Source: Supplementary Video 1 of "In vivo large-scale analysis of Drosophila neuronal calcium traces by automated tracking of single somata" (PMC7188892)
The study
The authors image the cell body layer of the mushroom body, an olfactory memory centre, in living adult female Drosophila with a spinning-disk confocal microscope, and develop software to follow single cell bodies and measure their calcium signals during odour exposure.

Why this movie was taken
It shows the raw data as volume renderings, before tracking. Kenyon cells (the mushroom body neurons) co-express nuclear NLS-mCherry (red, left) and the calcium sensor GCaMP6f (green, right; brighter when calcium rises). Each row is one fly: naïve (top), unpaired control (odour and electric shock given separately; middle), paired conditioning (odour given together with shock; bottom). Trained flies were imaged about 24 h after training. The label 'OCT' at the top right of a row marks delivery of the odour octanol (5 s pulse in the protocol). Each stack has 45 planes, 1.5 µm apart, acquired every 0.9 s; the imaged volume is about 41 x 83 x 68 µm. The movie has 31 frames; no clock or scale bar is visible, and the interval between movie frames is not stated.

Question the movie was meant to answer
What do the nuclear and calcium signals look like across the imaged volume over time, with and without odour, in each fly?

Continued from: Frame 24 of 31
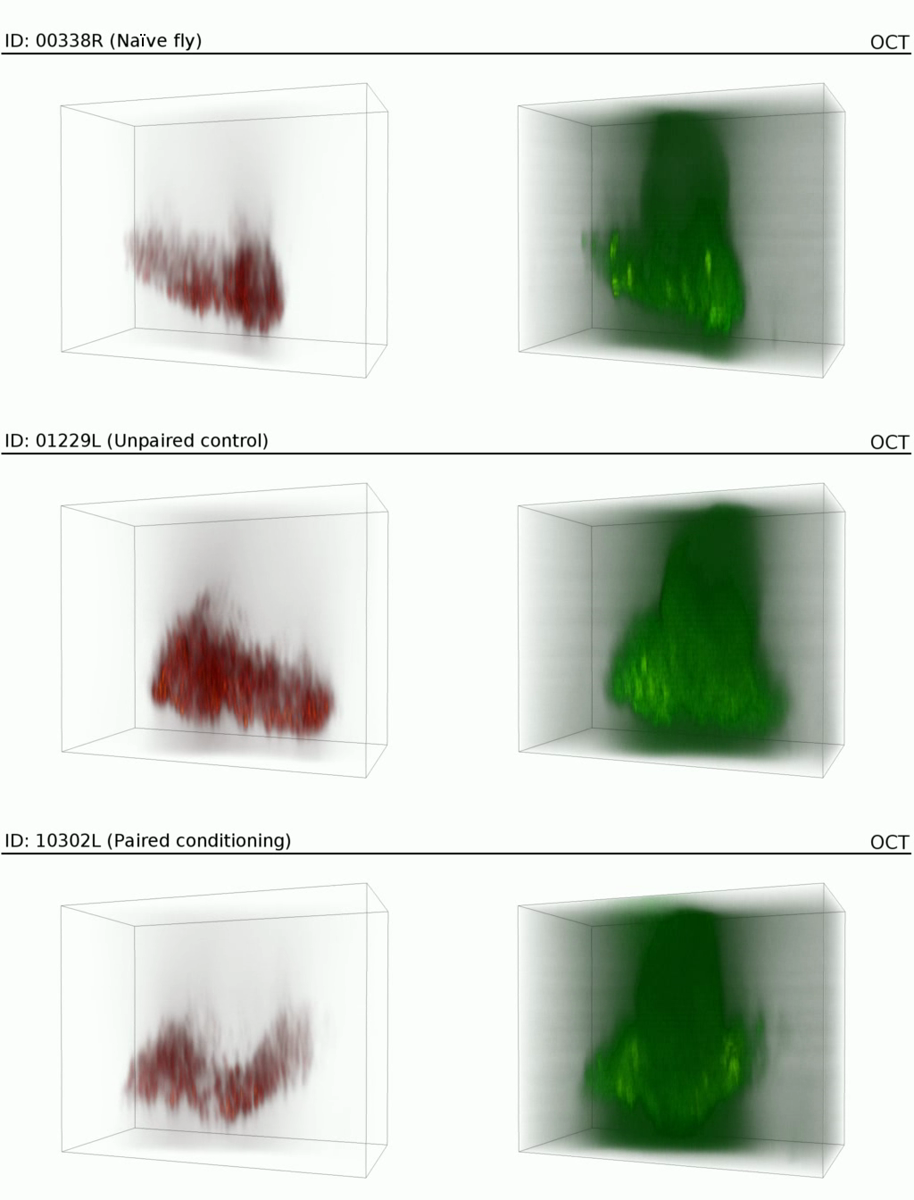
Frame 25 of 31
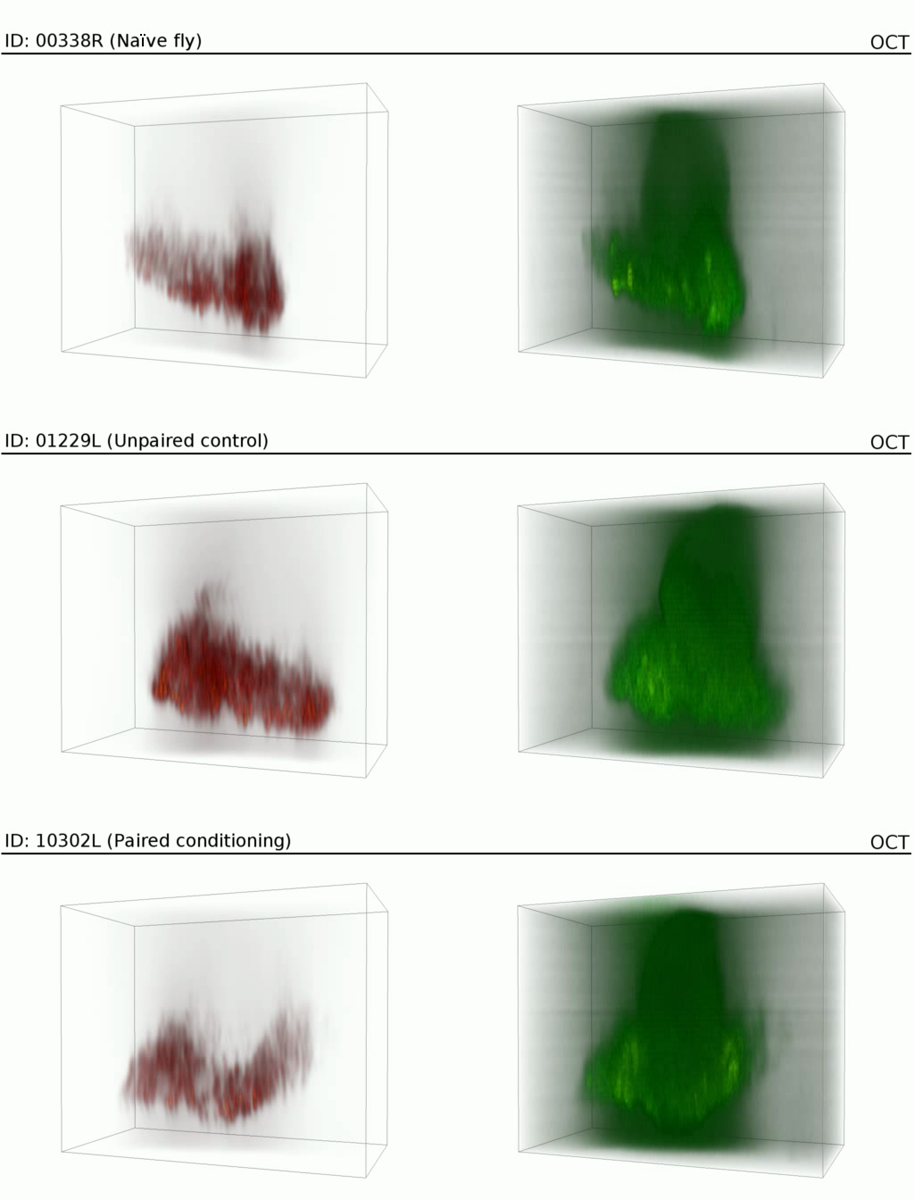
The octanol response is now waning in all three flies while the odour is still labelled, but single Kenyon cells leave it at different times. In the naïve fly, one soma on the thin flank loses most of its GCaMP6f signal and spots in the densest part of the layer dim, while a small group lower on the same flank stays bright. In the unpaired fly, the outer spots of the flank cluster sink nearly to baseline, and what remains lies in the patch that was already brighter before odour. In the paired fly the outlying soma has faded out, yet a few somata on both flanks stay active.

The calyx-side column is now close to its pre-odour level in the naïve and paired flies. Its signal has thus nearly gone while odour is still labelled, which points to adapting projection-neuron drive or APL inhibition rather than loss of odour. The naïve fly's bright lower group outlasts it, so those somata probably keep spiking on the strongest remaining input or hold calcium longer than their dendrites. The naïve fly's nuclei move too little to explain the difference between its fading and persistent cells. The unpaired fly's calyx-facing nuclear peak and the paired fly's sheet shift slightly, which may alter single spots but is too local to explain the overall decline.

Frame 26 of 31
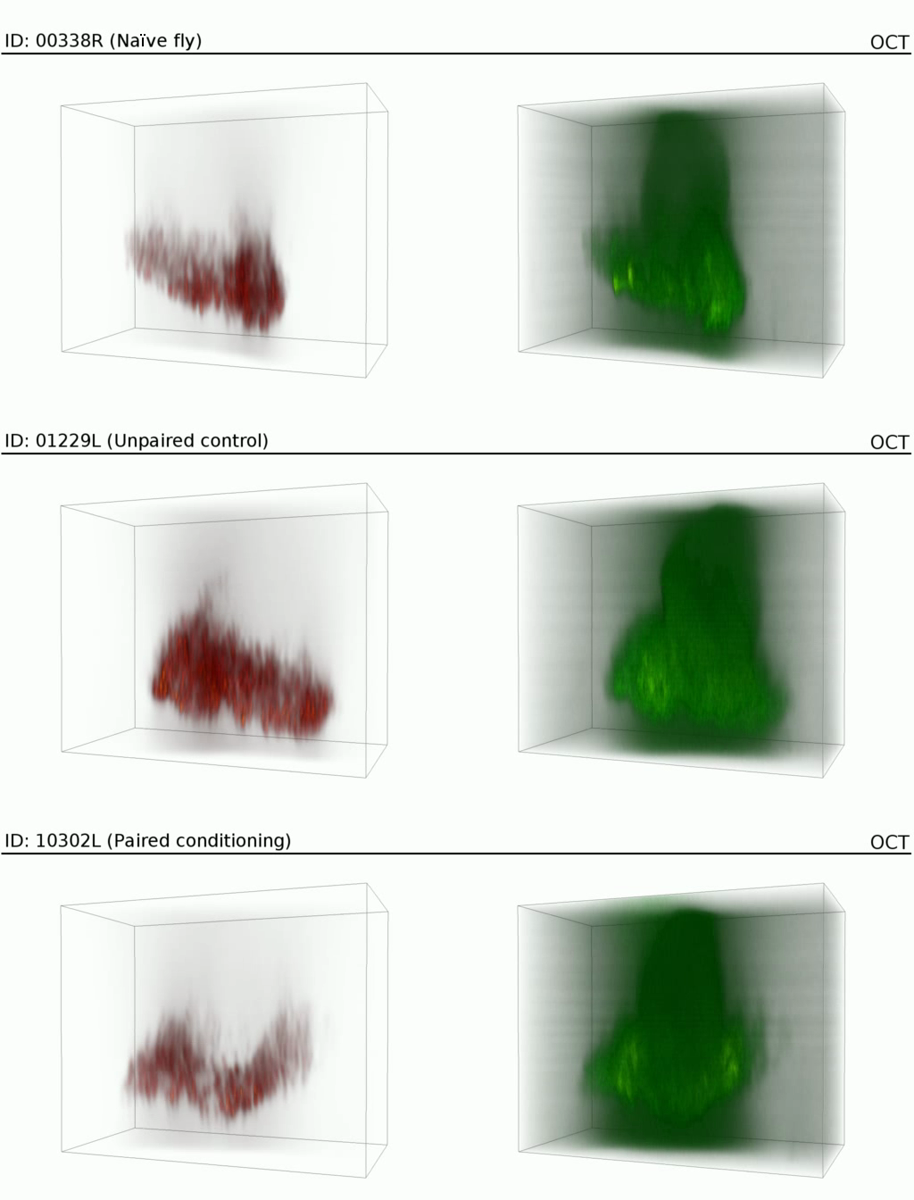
The octanol response keeps shrinking to a few Kenyon cells, though the odour is still labelled. In the naïve fly, GCaMP6f fades further in the densest part of the layer, while a small group on the thin flank stays bright above silent neighbours. The paired fly keeps weaker spots on both flanks. Its nuclear sheet shifts slightly along the imaging axis, so small changes along its lower edge are partly motion; the naïve fly's nuclei hardly move, so falling calcium is the better explanation there.

The calyx-side column is back at its pre-odour level in the naïve and paired flies. The persistent somata may still spike on strong coincident input too local to show there, although slow calcium clearance could also keep them bright. In the unpaired fly, the remaining signal has stopped sinking and looks slightly more concentrated, in the patch that was bright before odour. Because its calyx-facing nuclear peak and column outline also shift, this is not clear evidence of renewed firing.

The label has now been on for six frames. At one 0.9 s volume per movie frame, as the frame numbers in the study's companion rendering suggest, that is about 5.4 s, matching the 5 s pulse. Most of the decline therefore occurred during odour, favouring adaptation or APL inhibition over stimulus loss.

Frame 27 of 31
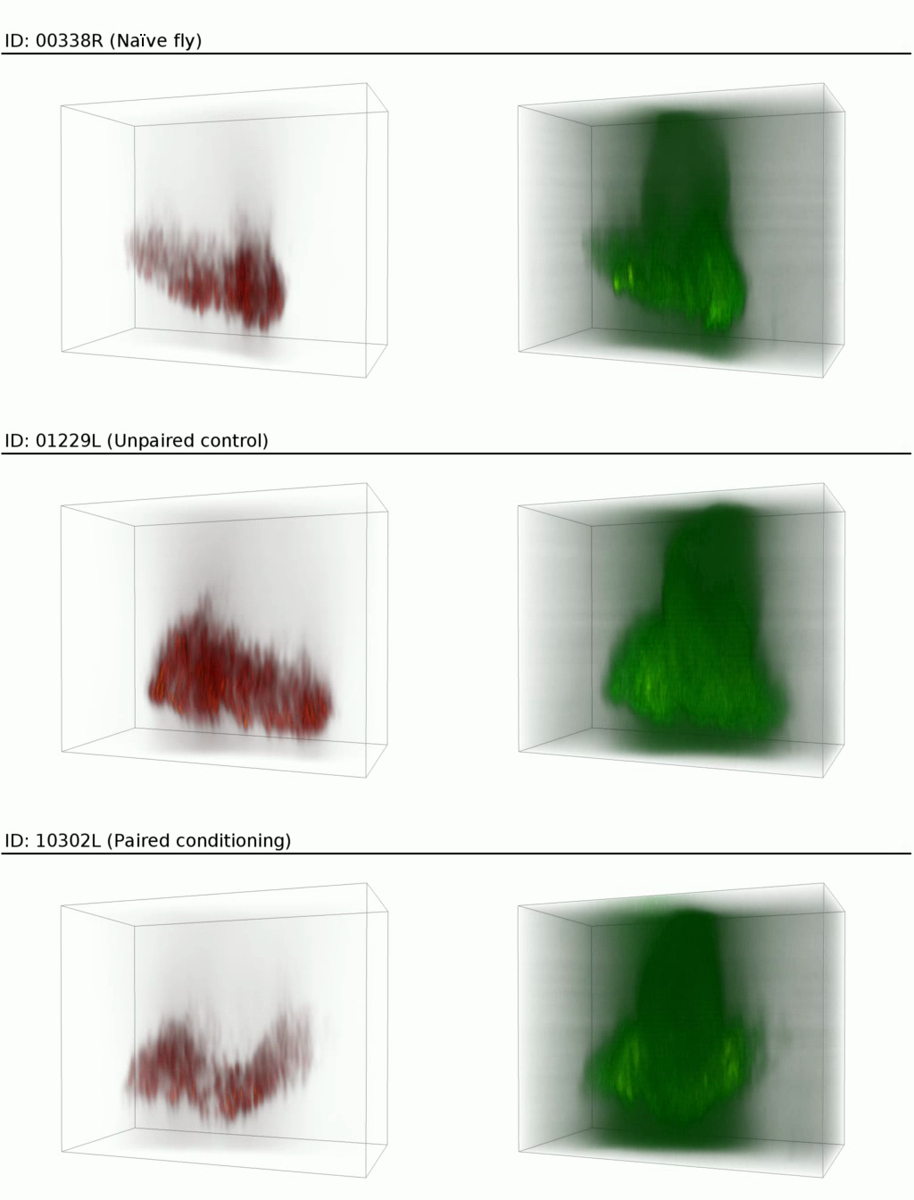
Octanol delivery has ended in all three flies, but a few Kenyon cells still hold raised calcium. In the naïve fly, the small group on the thin flank remains bright, though slightly reduced, while its nuclei hold still. The paired fly keeps active somata on both flanks, and those on the flank with the outlying soma look slightly more spread out, too subtly to call a new response to odour offset.

Persistence just after the label goes off does not require continued spiking. Odour may linger at the antennae, and a soma needs time to extrude calcium before GCaMP6f releases it and dims.

In the unpaired fly, the flank cluster looks a little duller and more diffuse, but the nuclear sheet shifts outward on that side and its calyx-facing wisp shortens, so motion contributes. The slight concentration seen one step earlier has not held, which weakens any idea of renewed firing.

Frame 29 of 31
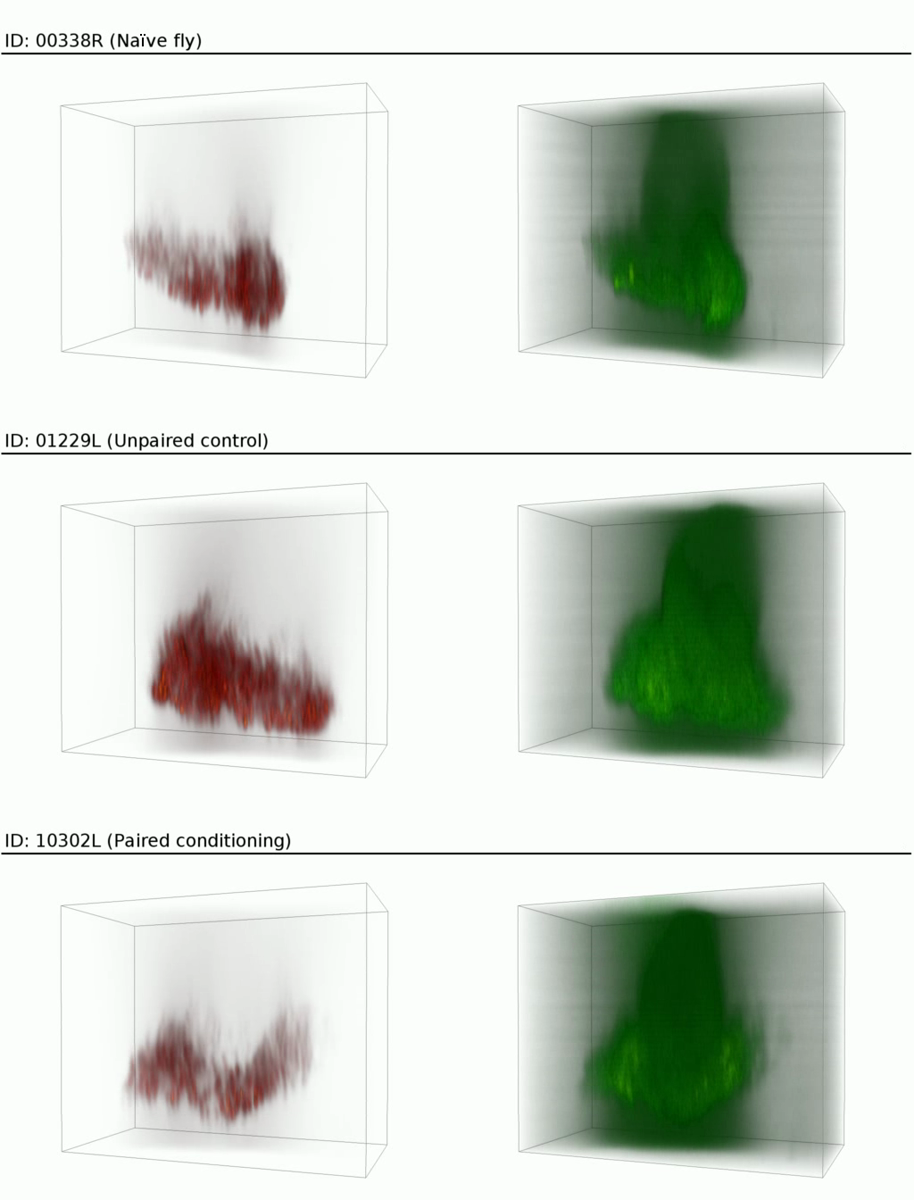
The Kenyon cells are slowly coming down from the octanol response, with no new firing evident after the odour has gone. In the naïve fly, the small group on the thin flank dims over both steps but still stands out from its neighbours, while its nuclei hold still, so falling calcium is the likely cause. The paired fly keeps weaker active somata on both flanks, with only slight changes among them.

The calyx-side column stays at its pre-odour level, so the tail is confined to somata. At 0.9 s per frame it has lasted two to three seconds beyond the label, longer than GCaMP6f unbinding alone probably explains. In other work on untrained flies, prolonged calcium responses were commoner in Kenyon cell somata than in their dendrites, some lasting over 20 s after odour (PMC5960692), so slow calcium handling in the soma is a likely contributor. Lingering odour or continued weak spiking remains possible.

In the unpaired fly, the nuclear sheet's outer edge moves back inward and the column outline changes with it. The flank cluster looks slightly more compact, but this accompanies motion, so it does not show renewed activity.

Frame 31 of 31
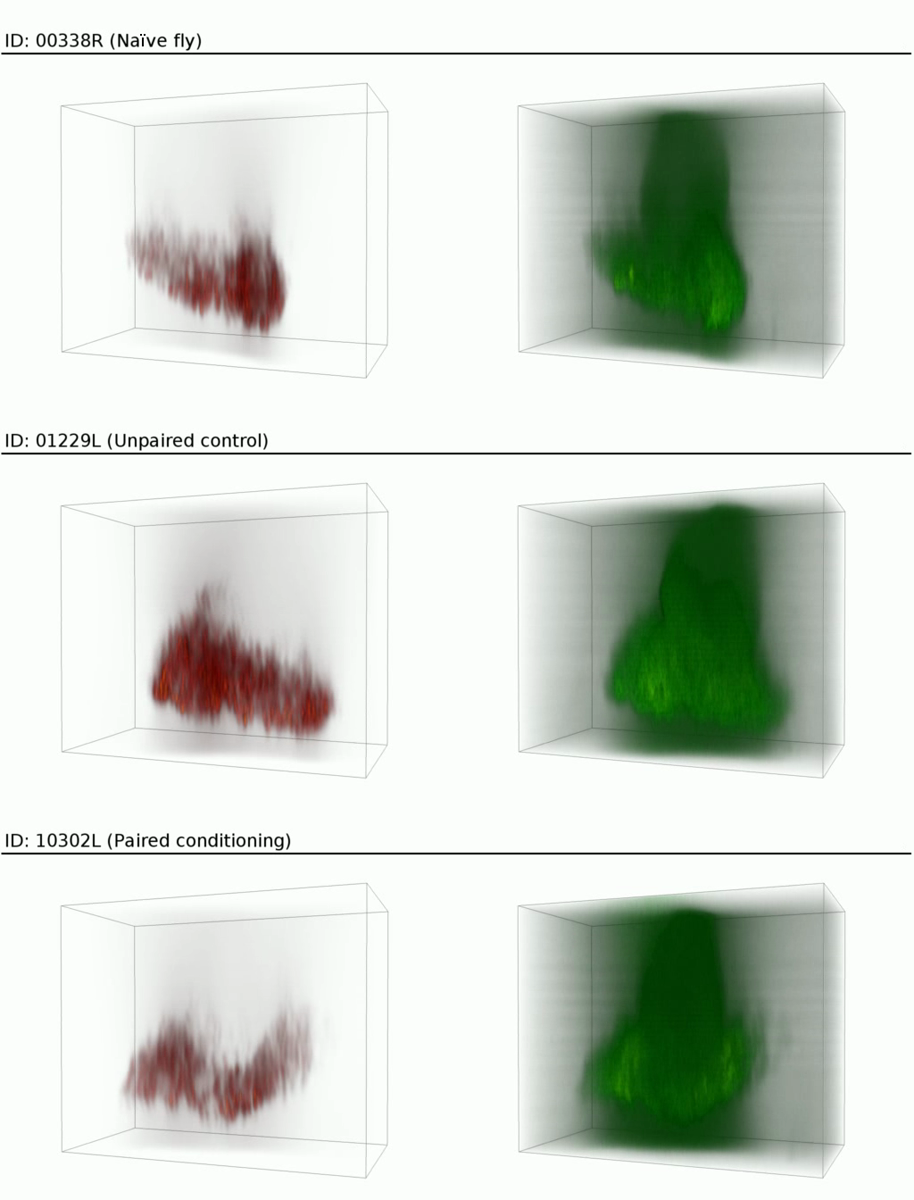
The Kenyon cells are nearly back to rest as the movie ends, but recovery looks incomplete in the naïve and paired flies. In the naïve fly's small group on the thin flank, the outer soma has almost faded while the inner one still stands out from its neighbours. Its nuclei hold still, so these somata are probably still extruding calcium. Continued weak spiking or lingering odour remains possible. No new somata clearly light up, so there is no sign of a separate response to odour offset.

The paired fly keeps patches on both flanks with little change. Both flanks had brighter patches before odour, so most of this signal is baseline, but the patches remain slightly brighter than they were then, which suggests a small response tail on top.

In the unpaired fly, the calyx-facing nuclear peak becomes more ragged and the column outline changes again, so motion rather than firing best explains the subtle differences there. Across the movie, odour recruited sparse somata with different time courses, after a brief calyx-side signal that had gone before the label ended, but one fly per condition cannot reveal a training effect.

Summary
Kenyon cells receive odour input from projection neurons onto calyx dendrites. Each needs several inputs together to spike, and APL inhibition restrains them, so in other work few cells answer an odour. GCaMP6f reports the resulting calcium rise, while NLS-mCherry locates every nucleus.

Through frame 21 the somata stayed near baseline in all three flies, with lasting bright patches and small, repeated brain movements, mainly in the unpaired fly. The OCT label was on from frame 21 to 26. At frame 22 scattered somata lit up, and the calyx-side column brightened clearly in the naïve and paired flies, slightly in the unpaired fly. The column signal fell from frame 23 and was back to baseline by about frame 26, while somata were still being recruited at frame 23 in the naïve fly. The unpaired fly's flank cluster peaked then and fell at frame 24. By frame 31 most somata were near baseline, though a naïve-fly soma and the paired fly's flank patches stayed slightly raised. At 0.9 s per frame, supported by the companion rendering's frame numbers, the movie spans about 28 s and six labelled frames fit the 5 s pulse.

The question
The movie answers this partly. NLS-mCherry shows a curved sheet of nuclei that keeps its arrangement with and without odour, apart from small shifts that come and go (clearest in the unpaired fly's wisp, frames 9–12 and 15–19). GCaMP6f fills the cell-body layer and probably the calyx. It is uneven but steady before odour (frames 1–21), then shows a brief calyx-side rise (frames 22–25) and sparse bright somata (frames 22–26), and largely fades afterwards (frames 27–31). The contrast between frames 19 and 24 shows the somatic odour effect clearly, especially in the naïve fly. Single-cell traces and weak transients cannot be resolved reliably, and one fly and one trial per condition cannot reveal a training effect.

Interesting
1. Kenyon cells in the same fly kept different time courses, and some somata outlasted the calyx-side signal: the naïve fly's lower thin-flank group stayed bright at frame 26, when the column was back to baseline, and one of its somata was still raised at frame 31. Long somatic tails are known in Kenyon cells (PMC5960692). Continued spiking, slow calcium extrusion or a different Kenyon cell subtype could cause them. The difference is fairly sure, the cause is not. Voltage imaging or recording from these somata, with an odour sensor at the antennae, would separate them.

2. Responding somata were grouped, most clearly on one flank of the unpaired fly (frames 22–24). Kenyon cells from one neuroblast tend to lie together, so shared lineage or subtype might bias odour tuning. Confidence is low, because projection along depth can create apparent groups. Clonal or subtype labels and repeated trials with several odours would test it.

3. The calyx-side rise was brief and weakest in the unpaired fly. In the companion rendering it also looks larger and longer in the three paired flies than in the three unpaired ones. Training could change dendritic drive, but the naïve fly here responds clearly too, and expression, imaging depth, motion and display saturation differ between flies. Confidence is low. Raw column intensities across many flies of each group, with and without APL silencing, would decide.

